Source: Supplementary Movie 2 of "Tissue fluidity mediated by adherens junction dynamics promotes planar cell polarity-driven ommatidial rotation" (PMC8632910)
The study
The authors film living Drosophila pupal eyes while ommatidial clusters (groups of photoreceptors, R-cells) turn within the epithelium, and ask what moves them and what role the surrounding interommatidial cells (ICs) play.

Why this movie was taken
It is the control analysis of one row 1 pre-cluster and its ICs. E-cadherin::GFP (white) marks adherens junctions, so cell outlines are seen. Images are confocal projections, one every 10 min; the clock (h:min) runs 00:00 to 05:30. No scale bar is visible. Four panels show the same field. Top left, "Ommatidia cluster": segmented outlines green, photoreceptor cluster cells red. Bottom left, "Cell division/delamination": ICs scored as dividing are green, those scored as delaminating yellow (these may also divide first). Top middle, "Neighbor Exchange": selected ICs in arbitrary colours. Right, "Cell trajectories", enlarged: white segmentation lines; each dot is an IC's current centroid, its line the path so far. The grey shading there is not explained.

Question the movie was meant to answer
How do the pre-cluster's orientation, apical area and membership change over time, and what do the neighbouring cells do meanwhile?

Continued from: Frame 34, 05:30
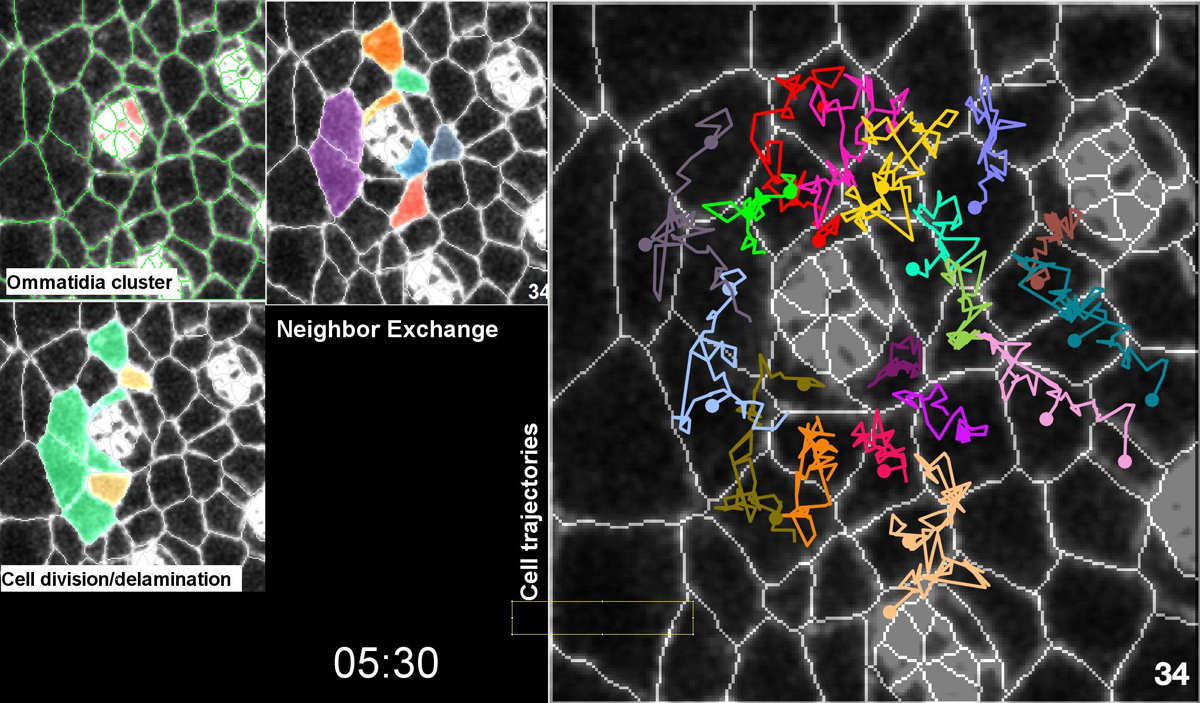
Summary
In this epithelium, an R-cell cluster recruits its last members, constricts and turns while the interommatidial cells (ICs) bound to it by E-cadherin divide, leave and swap neighbours. From 00:10 to 00:50 the ICs divide in rapid succession, probably as the second mitotic wave. Division pauses near 01:20, then resumes from 01:50 to 03:30, with one more by 04:10. Rounding ICs squeeze and skew the cluster, which recovers after they split, most clearly from 02:30 to 02:40. The R1/R6 pair closes against the core near 01:30 and R7 near 03:20, making a rosette of eight. The cluster turns about 40° counter-clockwise as viewed, in steps: mostly 01:30 to 01:50, 02:30 to 03:10 and after 04:50. From about 04:10 to 05:10 several ICs constrict and disappear, more than were scored to delaminate. The ICs do not circle with the cluster.

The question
The movie answers most of it. Orientation: lines joining three R-cell pairs turn together by about 40° from 00:00 to 05:30, after an early backward tilt of about 15° by 00:50, and pause from 03:10 to about 04:30. Neighbouring clusters' positions turn about 10° the other way, so this is not tissue rotation. Area: the eight apices together shrink by about half (00:00, 02:10, 04:00, 05:30); the R1/R6 cells narrow early, R3/R4 and R7 late. Membership: the same eight cells are assigned throughout, but three start as broad neighbours and close in, R1/R6 by about 01:30 and R7 by 03:20. Their identities come from position and the legend, not markers. The neighbours divide (00:50, 02:30), exchange contacts (02:10, 04:50) and are lost (04:40, 05:10), while their paths mostly fold back locally. One control cluster cannot show whether ICs drive, permit or resist rotation.

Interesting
1. Mitotic squeezing mostly reverses, whereas the neighbour exchanges followed here last: one contact gained by 01:40 holds at least to 05:00, and the insertion of 04:40 to the end. The tissue may be elastic over minutes but yield when junctions remodel. Moderately sure. Laser-cut junctions, and block mitosis, then compare recoil, exchange rate and rotation.

2. Most ICs lost here are recent daughters. Each scored pair loses one sister, an unscored pair loses both, and another unscored pair loses one; one undivided IC also goes. Division followed by loss may turn over ICs without adding many. The apical losses are fairly sure, the exits beneath are unseen. Image sister pairs in depth with caspase and myosin reporters, then block apoptosis and ask whether rotation slows.

3. The cluster turns counter-clockwise while 15 of 18 IC tracks end shifted clockwise around it, by 13° on average, much like the 10° shift of neighbouring clusters. The cluster therefore slips relative to its ICs, which suggests that its outer junctions remodel and argues against a ring of ICs dragging it round. Moderately sure for this cluster, though division shifts centroids. Track outer junctions across many clusters, in dorsal and ventral halves and in planar polarity mutants.

